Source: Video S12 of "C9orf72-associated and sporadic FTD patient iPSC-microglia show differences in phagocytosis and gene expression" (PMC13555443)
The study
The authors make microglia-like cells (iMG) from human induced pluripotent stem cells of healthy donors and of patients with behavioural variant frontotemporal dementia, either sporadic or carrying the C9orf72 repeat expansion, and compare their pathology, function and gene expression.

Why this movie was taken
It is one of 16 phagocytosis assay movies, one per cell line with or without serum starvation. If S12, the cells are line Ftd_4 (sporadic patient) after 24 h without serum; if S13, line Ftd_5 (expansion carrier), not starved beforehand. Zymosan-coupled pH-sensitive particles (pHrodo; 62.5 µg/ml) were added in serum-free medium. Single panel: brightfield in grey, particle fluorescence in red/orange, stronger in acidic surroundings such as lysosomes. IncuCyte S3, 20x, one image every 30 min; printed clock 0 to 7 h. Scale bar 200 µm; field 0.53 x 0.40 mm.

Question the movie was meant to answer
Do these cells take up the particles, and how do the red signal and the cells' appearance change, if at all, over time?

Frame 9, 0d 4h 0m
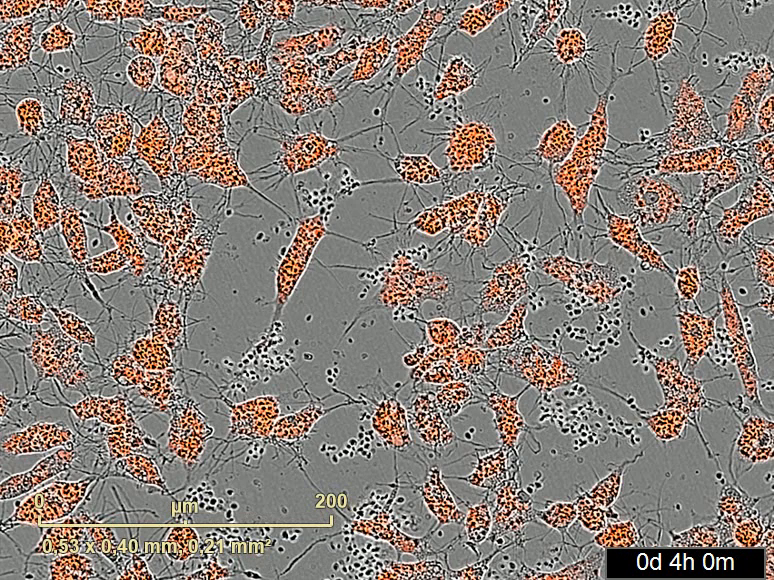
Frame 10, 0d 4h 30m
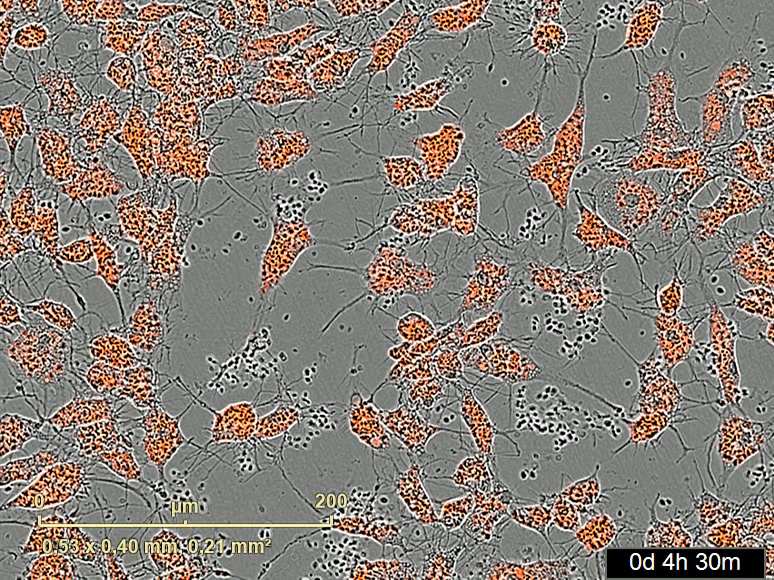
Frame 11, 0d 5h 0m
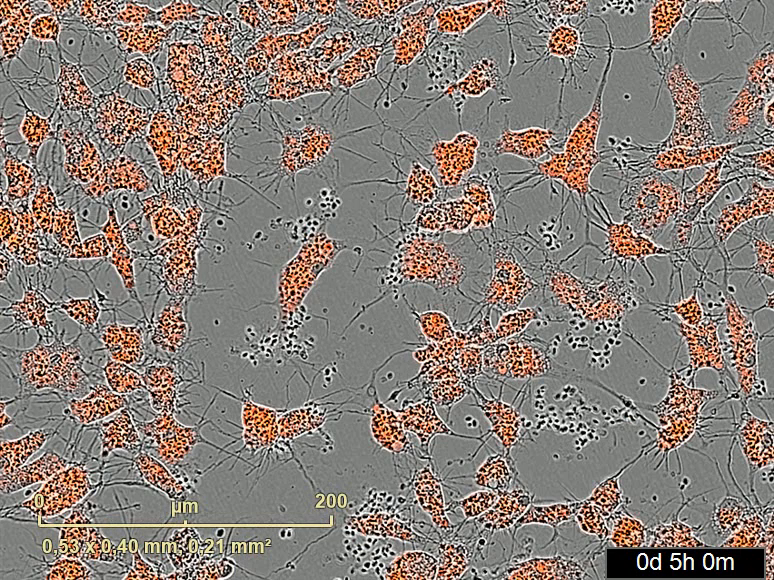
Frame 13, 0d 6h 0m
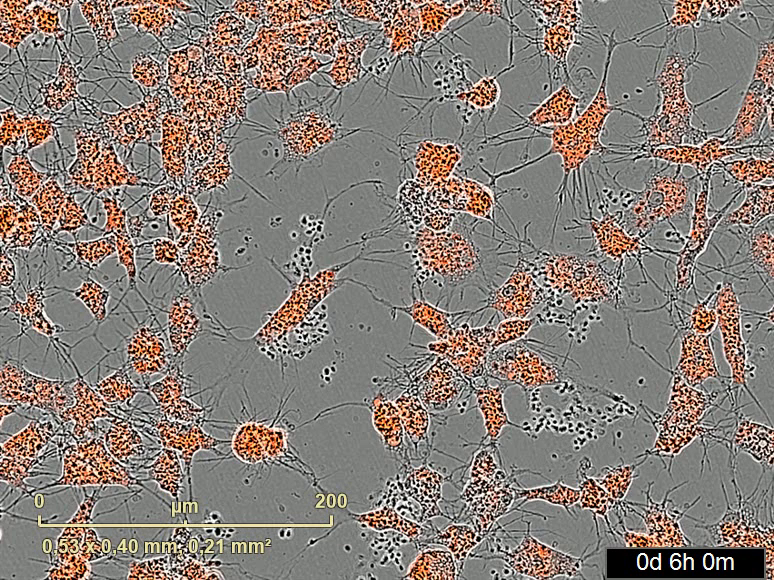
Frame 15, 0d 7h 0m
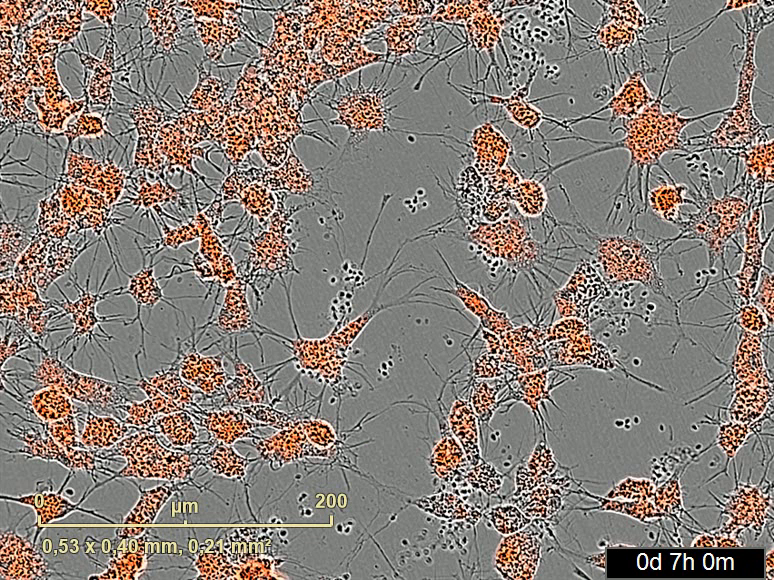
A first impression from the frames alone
A loaded cell appears to tow an uneaten zymosan clump over tens of micrometres instead of ingesting it. Seen: from about 4 h the cell has a clump at each end. It slides toward the lower clump and the upper clump follows. In the last hour, after allowing for the field shift, both move about 40 µm in the same direction. The lower clump is mostly lost once the body lies along it, yet much of the upper clump stays outside and dark. Inference: fine processes hold the particles and contraction or cell movement drags them. Towing without prompt engulfment would separate binding and pulling from phagosome closure, perhaps because the cell is full or the clump is too large and cohesive. Medium flow or stage motion is less likely because the particles keep their place relative to this moving cell.

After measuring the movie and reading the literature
One particle-filled cell tows an uneaten clump
In one movie, one particle-filled human microglia-like cell moved about 60 micrometres in two hours with a clump of about 15 to 19 uneaten yeast particles trailing at a nearly constant distance.

The tests that would establish cause could not be run: no membrane label, no inhibitor, no imaging faster than 30 min. There is also no clear repeat in the five other movies opened, and Figure 6 of the paper was not seen. The claim is therefore one event, in one cell of one movie.

That event is real. After alignment on debris, which removes jumps of up to 59 pixels, a cell-free trio of particles stays within 0.7 µm. From frame 11 to 15 a clump of 15-19 dark spots moves 59 µm and the particle-packed cell 62 µm in the same direction, their centres 38-42 µm apart throughout. In the last hour the figures are 37 and 40 µm, as the first reader estimated. The clump touches the cell as it starts and is joined to it by a short stalk at the end. The start lies between frames 9 and 11; my boxes changed there, so it cannot be set more closely. Most of the clump stays dark, but its spot area falls by about a fifth and slight colour appears in the last frame, so a few particles may have been taken up.

The simplest account is that the clump is attached and carried along. A pull by the surrounding network of processes could contribute, and the load-bearing structure is not seen.

The suggestion that the cell is too full to eat is not supported. The lower clump is drawn 23 µm toward the same cell, and its outside spots then fall from 30 to 13, which looks like continued uptake, although they could be hidden under the body. A second mat in the movie shifts and vanishes near other cells, but its particles were not followed. A candidate in mmc12 fails: for an hour its cell and clump move in opposite directions. The other four movies kept too few clumps to judge.

The text and legends I read describe fluorescence and motile processes, not towing (Figure 6 missed). The nearest paper opened, PMC6032007, shows protrusions retracting and leaving beads tethered but often uneaten. What is left as new is scale: a whole clump, tens of micrometres, two hours. It is a modest extension of known behaviour, and a caution that a red-only readout does not register particles held outside the cell.

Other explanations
1. Stage shift: excluded by the fixed trio, <0.02.
2. Medium flow: fixed free particles and constant offset to the cell argue against, 0.03. The trio may stick to the plate more firmly than the clump, so flow is not strictly excluded.
3. Contraction of processes from other cells moves cell and clump together: neighbouring cells and processes also shift; no test separates it, 0.15.
4. Thin lamella or deposited material, not a process, carries the clump: a form of the best explanation, not separable in brightfield.
5. Particles already inside a thin extension but not acidified: bright-haloed dark spots look like free ones, but no membrane label, 0.07.
6. Wrong identity across 30-min gaps: two subclumps keep their arrangement in f11-15, 0.03.

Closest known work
Nearest opened: PMC6032007 (passages). Filopodia-like protrusions of IpLITR-transfected RBL-2H3 cells attach to beads, retract and leave them tethered, often not engulfed. Same: capture and pulling separate from engulfment. Left as new: one multi-particle clump carried about 60 µm over 2 h by a human iPSC microglia-like cell.
PMC3791455 (passages): filopodia hold surface bacteria up to 40 min; cites earlier reports of filopodia pulling targets inward, but saw no inward movement of adherent bacteria. Differs: no towing.
PMC6402705 (passages): microglia carry debris to distant sites; passages read do not say it is held outside.
PMC8053999 (opened, a check, but only references returned; abstract): macrophages fold hyphae with Dectin-1, integrin and actomyosin. Differs: folding, not towing.
PMC3694118 and PMC9862770 (abstracts only): leukocytes take zymosan from loaded monocytes; serial uptake timing. The earlier work on filopodial tentacles cited by PMC3791455 was not opened.

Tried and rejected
Mmc12 as a repeat: rejected. In f10-12 its clump moves down (y 160 to 170) while the cell's red centroid moves up (209 to 174), against towing; in f12-15 both move down, by about 23 and 41 µm, unequal. My earlier 28 versus 33 µm used the favourable start frame 11. Its box count falls from 25 to 14 and the last registration step has 6 agreeing patches; the control speck is steady only in f11-14.
Template tracking: correlation 0.2-0.8, and the third control speck (278,162) jumped onto the clump. The automated search for moving clumps returned no output, so there is no unbiased count. Debris registration of mmc13, mmc3 and mmc15 failed. Genotype and starvation effects cannot be tested: movie number inferred, n = 1.

